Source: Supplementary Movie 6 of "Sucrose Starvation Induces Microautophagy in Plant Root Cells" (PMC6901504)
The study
The authors use Arabidopsis seedling roots and tobacco BY-2 cells to study how cells deprived of sucrose handle their own contents, looking at the vacuole, its membrane (the tonoplast) and the role of autophagy (ATG) proteins.

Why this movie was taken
It follows an autophagy protein and the tonoplast together in living root cells. The plants are Arabidopsis expressing 35Spro:GFP-ATG8a (green), which reports ATG8a in the cytosol and on autophagosomes. Membranes are magenta: seedlings were pre-stained with FM4-64 and the dye washed out so that it labelled the tonoplast before treatment. They were then moved to sucrose-free medium with E-64d, an inhibitor of papain-family proteases, for 5 h before filming. Single panel, merged confocal image. The printed clock runs from 0 to 200 sec over 201 frames, about 1 s per frame; playback is 10X speed. No scale bar is visible in the first and last frames.

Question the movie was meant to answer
Where are the GFP-ATG8a-labelled structures relative to the FM4-64-labelled membrane, and how do their position and motion change over time?

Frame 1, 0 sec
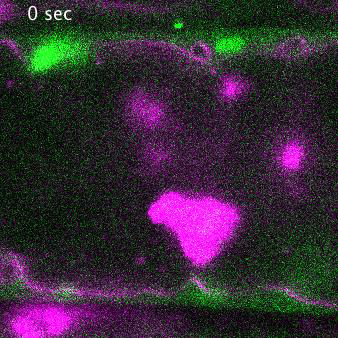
This is a vacuolated Arabidopsis root cell, in which one large vacuole confines the cytoplasm to a thin layer under the wall. ATG8a is a ubiquitin-like protein that becomes anchored by lipid to forming autophagosomes. In plants generally, autophagosomes fuse with the tonoplast and release their inner bodies into the vacuole for digestion; in microautophagy, the tonoplast itself engulfs cargo. Sucrose starvation promotes autophagy, while E-64d slows vacuolar proteolysis, so delivered material should persist. The experiment asks whether ATG8a structures lie outside, on or inside the tonoplast, and how they move there.

After 5 h, the cell keeps a thin cytosolic layer with diffuse GFP-ATG8a along both sides, bordered by FM4-64-labelled tonoplast. In-focus ATG8a is concentrated in two large bodies and one small punctum, all in or beside the upper layer. The large ones could be clustered autophagosomes, aggregates or thickened cytoplasm. Small FM4-64 rings sit at this tonoplast, one next to an ATG8a body, possibly infoldings or small vacuoles. Within the apparent vacuole lumen, dense FM4-64 masses lack obvious GFP; they are probably tonoplast-derived vesicles accumulating under E-64d, as described in starved roots (PMC7226842), though one optical section cannot exclude cytoplasm enclosed by folded tonoplast. A broad, blurred ATG8a haze also lies inside the lumen's outline near the lower layer, so ATG8a-containing material may already be in the vacuole, or in cytoplasm above or below this plane. A single frame cannot show whether anything is being delivered.

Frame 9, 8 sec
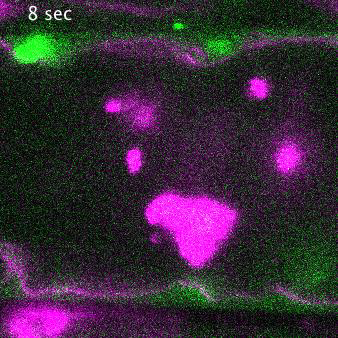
The vacuole's contents and the cytoplasm around it are moving by different rules. Several small FM4-64 bodies in the lumen wander independently: one moves rightward while two others move the opposite way, sharpening as they enter the focal plane, so their brightening is not new dye uptake. Such uncoordinated motion fits Brownian drift in vacuolar sap and strengthens the view that these small bodies are free inside the vacuole. The largest mass barely shifts, perhaps because of its size or an attachment out of plane. None carries obvious GFP-ATG8a.

In-focus ATG8a stays in the cytoplasmic layer, while the blurred haze persists inside the lumen's outline. The larger body slides along the layer and becomes more compact, probably carried by actin–myosin streaming, while the punctum stays put at the layer's outer edge. The tonoplast now curves continuously beneath the other ATG8a body and the neighbouring FM4-64 ring, placing that body on the cytosolic side. On the opposite side, a peak of tonoplast over GFP-rich cytosol reaches the tip of the large FM4-64 mass at 4–5 sec and drops back. Both bulges could be cytoplasm pushing the flexible membrane inward; no engulfment or release is visible.

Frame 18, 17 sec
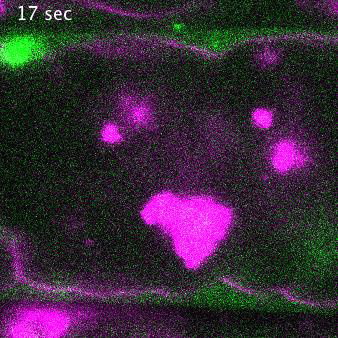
The cytoplasm is streaming past the vacuole and deforming its flexible boundary, while in-focus ATG8a stays on the cytosolic side. The large ATG8a body glides steadily along the upper layer toward the edge of the view. Along the opposite side, a wedge of GFP-rich cytosol again lifts the tonoplast to the tip of the large FM4-64 mass at 10–11 sec, then lowers and travels the other way. That mass hardly responds, so any contact was transient or only apparent in this section. Opposite directions along the two sides fit actin–myosin streaming.

The second ATG8a "body" spreads into diffuse cytosolic signal at 9–10 sec, while its tonoplast pocket is still deep; the pocket then becomes shallower and the signal starts to gather again by 16–17 sec. Such rapid spreading and regathering suits mobile, thickened cytoplasm or focus change better than a solid aggregate. The neighbouring FM4-64 ring is gone from this plane; its release into the lumen was not seen.

The small luminal bodies keep wandering and crossing the focal plane, still without obvious GFP-ATG8a. The punctum remains nearly stationary, perhaps tethered outside the stream.

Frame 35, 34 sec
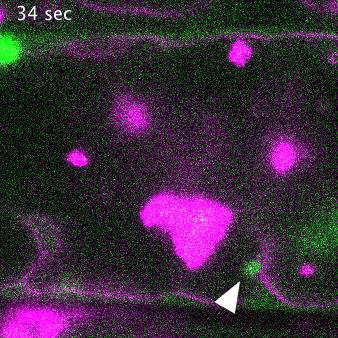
The tonoplast is being drawn into folds, and one now carries a compact ATG8a structure at its tip. Along the lower side, the GFP-rich wedge rises into a steep peak from about 22 sec, a denser ATG8a spot forms at its tip by 28 sec, and at 34 sec the spot (the authors' arrowhead) projects toward the lumen. Tonoplast borders the spot clearly on one side only, so it may be cytosolic, enclosed by membrane lying obliquely or out of plane, or beginning microautophagic uptake. Release is not shown.

A second fold farther along that side bends into a hook. A compact, round ATG8a body comes in beside its tip at 22–23 sec, lies just beyond the tip by 25 and is gone by 27. It may be a luminal body brushing past, rather than cytosol gathered by the fold. Actin-driven streaming probably helps shape both folds, and they could be sections through transvacuolar strands.

On the upper side, the diffuse ATG8a in the tonoplast pocket regathers into a compact patch from 18 sec, slides along the layer as the pocket flattens, then disperses by 26. The large ATG8a body meanwhile slides out of view the other way, so this layer carries traffic in both directions. The punctum disappears from the plane. Small luminal bodies keep wandering, without clear GFP.

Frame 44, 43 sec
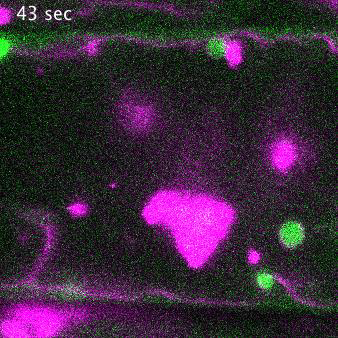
ATG8a now appears in compact, rounded bodies on the luminal side of the tonoplast line. The spot at the fold's tip brightens and rounds up by 38–40 sec, with FM4-64 overlapping part of its edge; some of that overlap comes from a small FM4-64 body that touches it at 39 and 41 sec and stands apart again by 43. The fold then leans back toward the lower layer, yet still ends at the spot. Such a tethered bud fits tonoplast wrapping around cytosol, or around a vesicle already carrying ATG8a, as in microautophagy, but scission is not visible.

A larger GFP-filled sphere sharpens nearby at 39 sec, with patchy FM4-64 at its edge and no visible link to the tonoplast. It probably entered focus from the blurred haze that has drifted through this part of the lumen since the first frame, rather than forming here. It may be free in the sap, or a cytoplasmic protrusion cut in cross-section.

A third ATG8a body appears just beneath the upper tonoplast, against a drifting FM4-64 body; contact does not show fusion. The second, hooked fold persists.

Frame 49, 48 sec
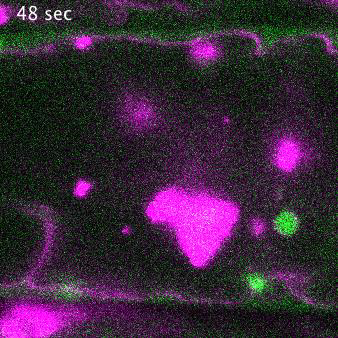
The larger ATG8a sphere now behaves like a body suspended in vacuolar sap. It jitters back and forth by about its own width or less, dims near 47 sec and is sharp again a second later, staying round with no visible stalk. This resembles the wandering of the small FM4-64 bodies, one of which brushes past without merging, and weakens the idea that the sphere is a cross-section through a protrusion. How it entered the lumen was not recorded, and a thin out-of-plane link remains possible.

The ATG8a body beneath the upper tonoplast swings around its FM4-64 partner to the luminal side, then fades by 48 sec while the partner remains. It probably left the focal plane, but speed alone does not prove that: in another movie of this study, GFP vanishes from an FM4-64-edged vesicle within about a second. Their continued contact suggests adhesion.

The smaller bud shifts as its fold blurs and cytosol thickens beneath it; the link looks fainter, but scission cannot be told from defocus. Meanwhile the upper tonoplast bends into a new hook backed by GFP-rich cytosol, probably pushed by streaming.

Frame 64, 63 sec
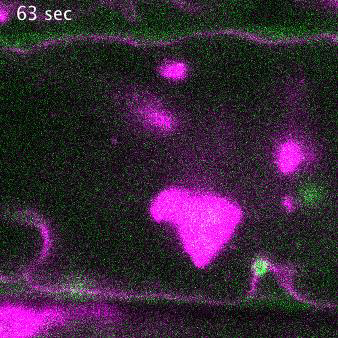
The two ATG8a populations now separate: one kind of body floats free in the vacuole, while the bud remains tied to the tonoplast. The ATG8a body beneath the upper tonoplast returns by 50 sec, so its fading was focal loss rather than loss of GFP. It rolls around its FM4-64 partner until 56 sec, then by 58 sec both stand clear of the tonoplast and of each other, making their contact at most weak, reversible adhesion, not fusion as seen here. It has left the plane by 63 sec. The larger sphere also drifts away and defocuses, with a small FM4-64 body repeatedly beside it.

The bud elongates from 50 to 56 sec, then rises and rounds up as its fold sharpens. From 60 sec a second, narrow membrane tie is distinct, and by 63 sec tonoplast runs down both sides from the ATG8a spot, with FM4-64 over its edge, so the fainter link at 48 sec was not scission. The space between the two ties is almost as dark as sap, so a broad cytosolic protrusion is unlikely; the body more probably sits in a pocket at the meeting of narrow tonoplast folds or tubules. Such a pocket is a plausible precursor of the free spheres, though no release is recorded. Meanwhile the upper hooks flatten, showing that most tonoplast folds relax without pinching off visibly.

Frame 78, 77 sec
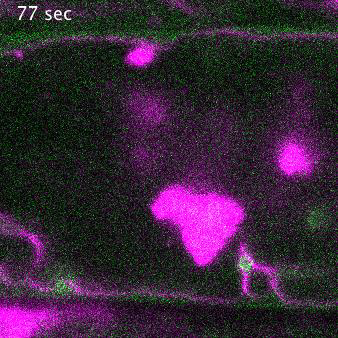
The ATG8a bud stays held by the tonoplast, which tightens around it into a junction of folds. From 65 sec FM4-64 rims the spot more evenly, and from about 70 sec a short membrane spike also extends beyond it toward the large FM4-64 mass. By 77 sec two membranes still tie it to the lower layer, and the space between them stays as dark as sap, so the body probably sits in a pocket where narrow folds or tubules meet. In starved tobacco BY-2 cells, tubules on the tonoplast likewise capture acidic granules from the cytosol (PMC7226842). The stable arrangement fits stalled or slow wrapping, and no scission occurs.

The free ATG8a sphere sharpens against an FM4-64 body at 70–72 sec, then separates and defocuses, again without fusion. Another FM4-64 body reaches the upper tonoplast by 65 sec and remains there, moving with a dip in the membrane, suggesting adhesion. In the lower layer, a diffuse ATG8a patch becomes more compact, through clustering or refocusing.

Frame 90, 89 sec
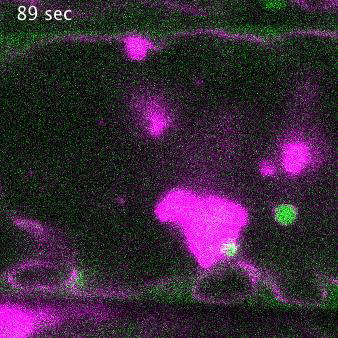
The ATG8a bud loosens its hold on the lower layer and moves against the large FM4-64 mass. One of its two membrane ties disappears between 79 and 81 sec, leaving a single stalk, and the leading spike is no longer distinct by 83 sec as FM4-64 rims the spot. This fits tonoplast closing around cytosol to form a narrow-necked bud, although the lost tie may simply have left the plane. The bud meets the mass by about 85–87 sec and overlaps its edge at 89 sec. The stalk broadens and blurs but still ends close by, so neither scission nor fusion is established.

The larger free ATG8a sphere returns to focus and drifts toward the mass, staying round, with no stalk and a faint FM4-64 edge, consistent with a membrane-bound body in sap.

From 87 sec, loops of tonoplast surround sap-dark spaces beside thickened GFP-rich cytosol. These are probably sections through folds or small vacuolar compartments, showing extensive remodelling rather than cargo uptake. The FM4-64 body at the upper tonoplast remains attached.

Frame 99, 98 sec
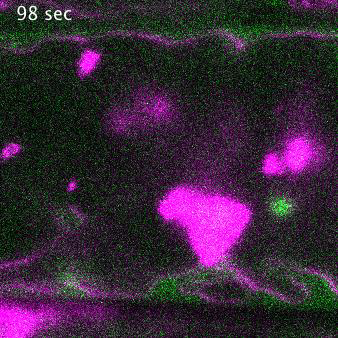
The tonoplast lets go of one body and leaves the fate of another unresolved. The FM4-64 body at the upper tonoplast breaks contact between 90 and 92 sec and wanders off along the lumen, so its attachment was a weak, reversible adhesion rather than the start of fusion.

The ATG8a bud stays pressed against the large FM4-64 mass, rimmed by FM4-64, until 95 sec. It then slides down the edge of the mass toward its tip, dimming and blurring at 96–97, and is barely traceable by 98. The tonoplast stalk still reaches that tip. ATG8a and FM4-64 signals of the bud fade together, which fits the body slipping behind the mass or out of the plane, with or without its neck, better than loss of GFP alone. The larger ATG8a sphere keeps jittering, its faint FM4-64 edge visible when sharp, and blurs at 98 sec.

In the lower layer, one tonoplast loop opens into a curved sheet and another flattens as GFP-rich cytosol gathers beside it, favouring mobile folds over sealed compartments, probably reshaped by streaming.

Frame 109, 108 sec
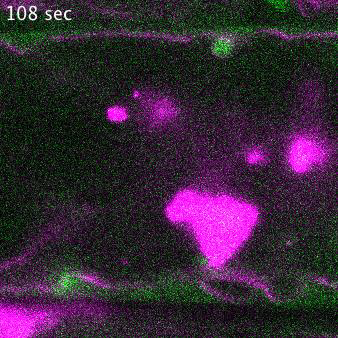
A second site on the tonoplast now holds an ATG8a body. At 98 sec the upper membrane carried only a short spike pointing into the lumen. ATG8a appears beside it at 100 sec, is compact and partly bordered by FM4-64 at 103, and by 108 hangs just beneath the membrane line with a faint FM4-64 edge. This resembles the earlier lower bud and fits tonoplast wrapping around cytosol, but a free sphere drifting into focus and touching the membrane would look similar, and no neck or scission is resolved.

At 108 sec a small ATG8a spot also shows on the far flank of the large FM4-64 mass, just beyond the tip toward which the earlier bud slid. It may be that bud emerging on the other side, but its path beneath the tip was not followed.

The free sphere sharpens at 100 sec with a patchy FM4-64 rim, touches the large FM4-64 mass by 103, then separates, dims and has nearly vanished by 108. No GFP passes into the mass, so this was contact without fusion, followed probably by focal loss.

In the lower layer, an ATG8a patch concentrates beneath a bending tonoplast. One sap-dark loop persists under the mass, so a sealed compartment remains possible there.

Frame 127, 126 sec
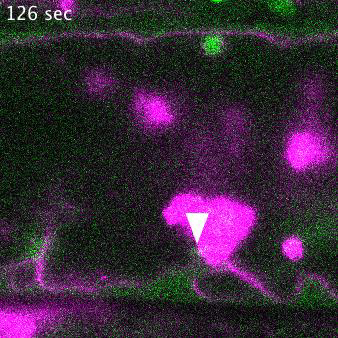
The tonoplast holds its second ATG8a body only loosely. The body stays close beneath the upper membrane, round and bright with a partial FM4-64 edge, but at 112–113 sec it drops clear by about half its own width, with dark sap between and no visible stalk, and touches again by 116. It is therefore probably a luminal body adhering to the membrane rather than a bud on a short neck, although a link out of plane remains possible.

At the tip of the large FM4-64 mass, which the authors mark with an arrowhead, a faint ATG8a spot comes and goes: it is visible at 111–114 sec, undetectable from 115 to 123, and back at 124–126. If this is the earlier bud, its disappearance at 98 sec was tilting or focal loss rather than destruction. The tonoplast beneath tightens into a straight line from the tip to the lower layer, suggesting that the mass is anchored there, which would explain its stillness.

Farther along, an oblique fold gathers ATG8a by 120 sec and stands upright by 126, repeating the first fold's early behaviour. A small FM4-64 body apparently passes the mass without merging.

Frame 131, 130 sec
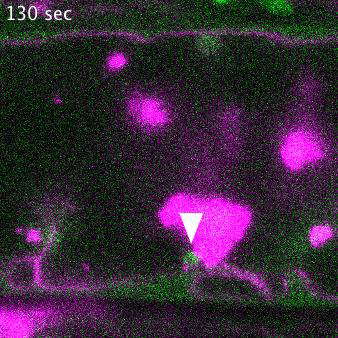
The ATG8a body at the tip of the large FM4-64 mass comes back as a distinct round spot at 129 sec and persists at 130, with patchy FM4-64 beside it. This strengthens the idea that the faint spot is a lasting body moving through the focal plane, probably the earlier bud, but its identity across the gap and any neck remain unproven. The tonoplast strand beside it changes from straight to bowed while the mass barely moves, so the strand may be a loose link or simply a neighbouring fold, rather than the taut anchor I suggested.

The second ATG8a body stays beneath the upper tonoplast until 129 sec, then almost vanishes within one second. Cytosolic ATG8a nearby remains bright, so focal loss is likelier than bleaching or digestion; release from the membrane is possible but unseen.

ATG8a also fades from the upright fold as its tip blurs, leaving no clear bud there. Small FM4-64 bodies continue to wander.

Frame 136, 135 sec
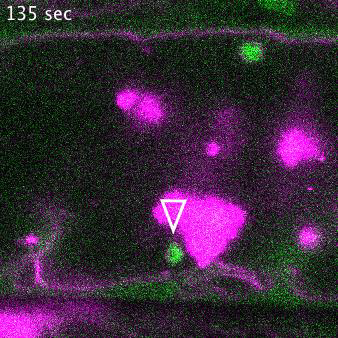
The ATG8a bud near the large FM4-64 mass now looks like a free body. It brightens from 131 sec, and by 135 it has drifted off the tip of the mass into dark sap, with no stalk visible to the tonoplast just beneath. The authors' arrowhead turns from filled to open at 132 sec, probably marking release. Scission would complete microautophagy, but the moment of cutting is not seen, and a thin neck out of plane or an earlier cut remains possible.

The second ATG8a body returns, so it had left focus. At 132 sec it hangs clear of the upper tonoplast with FM4-64 around most of its edge, then shifts about one diameter along the membrane by 135, as expected of loose adhesion at most. Its rim supports cytosol wrapped in tonoplast-derived membrane, although dye transferred from other membranes could also label it.

Two FM4-64 bodies touch at 135 sec but stay distinct, so contact has not become fusion.

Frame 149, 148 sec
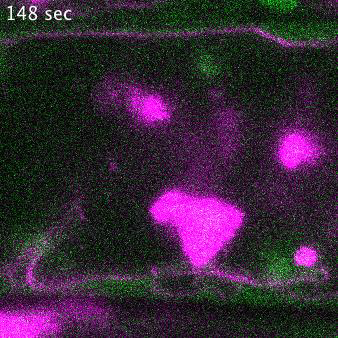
The ATG8a bud now behaves as a free body in the vacuole, much the strongest evidence so far that it has separated from the tonoplast. From 135 to 140 sec it travels more than three of its own diameters from the nearly stationary FM4-64 mass, with no visible stalk; the authors' arrowhead follows it along the lumen, where it is barely detectable by 144 sec. A neck would hardly allow such travel, so scission has probably occurred, completing microautophagic uptake, although the cut itself was not seen. On the way it drops out at 138 sec and is back at 139, so at least part of its fading is focal loss rather than loss of GFP.

The second ATG8a body also moves away from the upper tonoplast and wanders, blurred, confirming that its attachment was not lasting. A small FM4-64 body passes beside it at 142 and again at 146 sec without visible merging.

The touching FM4-64 bodies separate by 142 sec, so their contact was reversible. The upper membrane spike flattens, while diffuse ATG8a persists just on the luminal side of the lower tonoplast without forming a distinct bud.

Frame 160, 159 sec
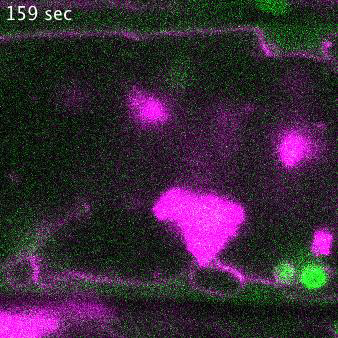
The vacuole's lower margin now reveals at least two ATG8a bodies, most likely brought into focus rather than assembled here. The GFP-ATG8a haze, which peaks on the luminal side of the tonoplast line, gives way to one bright round body by 154 sec, and a smaller one, partly edged by FM4-64, is distinct by 158–159. The diffuse signal was therefore probably defocused bodies already inside the vacuole. The smaller could be the released bud returning, but its path was lost. Both now rest at the tonoplast's own level, where the membrane line is broken, so they may be free and touching it or still held in pockets; a cytosolic position is less likely.

The neighbouring FM4-64 body drifts out of view and returns against the bright body without merging, again suggesting contact without fusion.

The sap-dark loop below the large FM4-64 mass rounds open, strengthening the case for a small vacuolar compartment or deep fold. GFP-rich cytosol pushes the upper tonoplast into a steep step, while the second ATG8a body drifts out of focus.

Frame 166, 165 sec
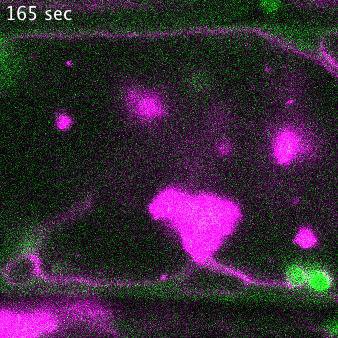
The tonoplast keeps its hold near the two ATG8a bodies at the lower margin while they draw together. From 163 sec the smaller one brightens and closes the gap, and by 165 they touch but remain two distinct spheres, each with patchy FM4-64 at its edge. The membrane strand from the large FM4-64 mass now runs right up to the smaller body. Both bodies have moved no more than about their own width, unlike the free-roaming spheres, so they are probably adhering to the tonoplast or held in its pockets; no neck or fusion is resolved.

The neighbouring FM4-64 body touches the larger ATG8a body at 160 sec, drifts off, defocuses and returns alone by 165, showing another reversible contact.

The sap-dark loop beneath the mass loses its lower outline from 163 sec, weakening my case for a sealed compartment and favouring a mobile fold, though it may have left the plane. The upper step relaxes into a slope, as expected of flexible tonoplast pushed by streaming cytosol.

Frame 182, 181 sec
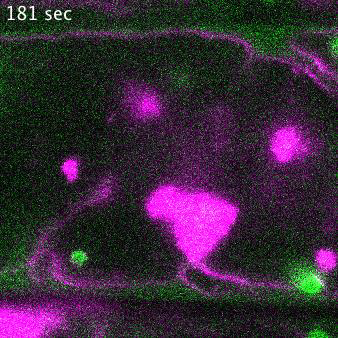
The vacuole now reveals another ATG8a body inside a bay between the lower tonoplast and the oblique fold. A spot appears against the lower membrane at 168 sec, is brightest at 169–170 and shows again at 173; it fades, then returns at 181 as a sharp sphere clear of the membrane, surrounded by dark sap, with no visible stalk. It is probably free and drifting through focus, but whether it is the released bud or a separate uptake product is unknown.

The paired ATG8a bodies stay at the lower margin. The FM4-64 body settles against both, overlaps them at 173 sec, slips away and returns beside the larger one by 181, without transferring GFP; the smaller blurs into haze, probably from defocus rather than fusion. Another FM4-64 body touches the large mass at 176 sec and is gone by 181, leaving merging or focal loss open.

The loop beneath the mass regains its lower outline from 168 sec, so I read its earlier loss too strongly. Cytosol again pushes the upper tonoplast into a step.

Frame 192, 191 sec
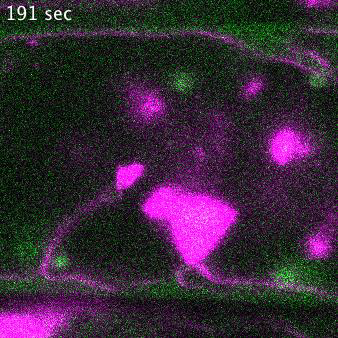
The tonoplast's oblique fold now carries a dense FM4-64 body at its tip. The tip brightens between 181 and 184 sec, then the body stays joined to the membrane through 191 as the fold bows, much as the large mass sits on its own strand. It probably came into focus rather than forming here, and could be folded tonoplast or adhering undigested membrane. Another small FM4-64 body passes nearby at 188–189 sec and is lost without visible merging.

The ATG8a sphere in the bay drifts into the angle between fold and lower tonoplast, keeping a patchy FM4-64 edge and no visible stalk. Its changing separation from the membrane supports a free body, and its dimming by 191 sec fits focal loss.

At the lower margin the paired ATG8a bodies exchange focus. The larger one dims from 182 sec and blurs beside the FM4-64 body, while the other, probably the smaller one, sharpens at 186–188 sec next to that haze, then blurs above a now continuous tonoplast line, favouring a luminal position. They had therefore not fused. The FM4-64 neighbour separates again without taking up GFP. The upper step relaxes to a slope, while an ATG8a body shifts beneath the adjoining folds; whether it crossed the tonoplast is unresolved.

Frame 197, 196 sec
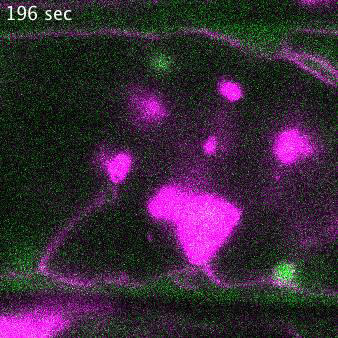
The tonoplast holds one ATG8a body at the vacuole's lower margin while other bodies drift through the section. This body sharpens again from 192 sec and is brightest at 195, round and with patchy FM4-64 at its edge. It shifts less than its own width, so it is probably adhering to the membrane. Its GFP survives repeated fading, which again points to focal loss rather than digestion under E-64d. FM4-64 lies along its lower edge at 196, but a neck cannot be excluded. Its former FM4-64 neighbour fades by 193 without merging.

The oblique fold straightens, and the dense FM4-64 body at its tip turns upright by 196 sec, joined only by a faint strand. This suggests a flexible attachment rather than a rigid anchor.

The ATG8a sphere in the bay fades by 195, and the one beneath the upper folds by 194, so whether the latter crossed the tonoplast remains unknown. A small FM4-64 body enters focus above the large mass and moves away from it, as expected of free material in sap.

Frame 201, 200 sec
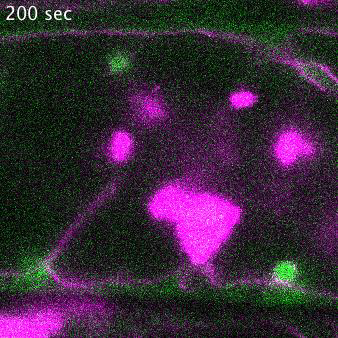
The vacuole ends the movie with ATG8a bodies on the luminal side of the tonoplast, one roaming and one held at the margin. The roaming body sits beneath the upper membrane and travels about two diameters along it by 200 sec, separated from it by dark sap and with no visible stalk, as expected of free material. The lower-margin body barely moves and becomes sharp and round, with a continuous FM4-64 line beneath it and GFP-rich cytosol on the other side. This strengthens its luminal position, probably by adhesion, though a neck out of plane remains possible.

The dense FM4-64 body moves away from the oblique fold's tip from 198 sec, leaving a dark gap. The attachment I described was therefore probably weak adhesion, unless a link lies out of plane. GFP-rich cytosol collects at the fold's base without forming a distinct bud, while the upper step relaxes again.

Overall, the movie supports microautophagic uptake, but scission itself was never resolved.

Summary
Sucrose starvation promotes autophagy, and this root cell appears to take ATG8a-containing material into its vacuole by folding the tonoplast, while E-64d probably helps delivered material persist. At 0 sec, in-focus GFP-ATG8a lies mainly in the thin cytosolic layer outside the FM4-64-labelled tonoplast; dense FM4-64 bodies without obvious GFP already occupy the lumen, and a blurred ATG8a haze suggests that some ATG8a bodies do too. Streaming cytosol probably helps reshape the membrane throughout. From 22 sec a fold rises, an ATG8a spot gathers at its tip by 28 sec, and it rounds up by 38–40 sec. Tonoplast holds and increasingly borders this bud (60–95 sec), at a junction of narrow folds around sap-dark space. The bud slides to the tip of the large FM4-64 mass (96–98 sec); a spot there is glimpsed at 108, 111–114 and 124–127 sec, is distinct from 129, and by 140 sec has moved more than three diameters away without a visible stalk. Other ATG8a spheres come into focus on the luminal side: one roams from 39 sec, one sits under the upper tonoplast from about 102 sec, loosely, and later drifts off, and others appear at the lower margin from 154 sec. They fade and return, which fits focal loss better than digestion. Most folds relax without visible uptake.

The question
Partly answered. ATG8a occurs in streaming cytosol, at tonoplast folds, and in round bodies on the luminal side, often with patchy FM4-64 edges. Cytosolic structures slide along the layer (0–24 sec); the bud stays tied to a fold (28–89 sec); free spheres jitter and wander (39–63 and 135–148 sec), while one at the lower margin barely moves (192–200 sec). The sequence at 28, 63, 89 and 129–140 sec supports microautophagic capture and release, and the authors describe the movie as the capturing of an ATG8a-containing vesicle. However, the bud is seen only intermittently from 98 to 129 sec, so its identity is inferred, and scission was never resolved. One optical plane cannot exclude hidden necks, and autophagosome fusion cannot be ruled out for spheres whose entry was unseen.

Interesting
1. GFP-ATG8a stays bright in luminal spheres, brighter than most surrounding cytosol. In the study's companion movie of a vesicle losing its fluorescence, GFP vanishes within about a second while FM4-64 remains, so persistence is not simply slow chemistry. Intact inner membrane may shield the cargo from acidic sap until it fails. The persistence is clear, the cause uncertain. A pH-sensitive reporter, free cytosolic GFP and a lipidation-deficient ATG8a could separate these ideas, with and without E-64d.

2. ATG8a and FM4-64 bodies touch repeatedly but show no GFP transfer or clear merging (49–58, 70–72, 160–191 sec). They may lack fusion machinery or adhere only weakly. Yet in the companion movie a small FM4-64 body lies against the vesicle just as its GFP disappears, so a rare contact might matter; one case cannot show cause. Fast volumetric imaging with a tagged tonoplast protein would test it.

3. ATG8a gathers at fold tips, yet only the first fold gave a lasting bud; the upright fold at 126 sec lost its signal by 130. Streaming might create folds while ATG proteins decide which mature. This is speculative: E-64d vesicles are fewer in *atg2*, *atg5* and *atg7* roots but not absent, so the ATG role may be indirect (PMC7226842). Brief actin or myosin inhibition, and an *atg* mutant carrying a cytosolic marker, would test each contribution.

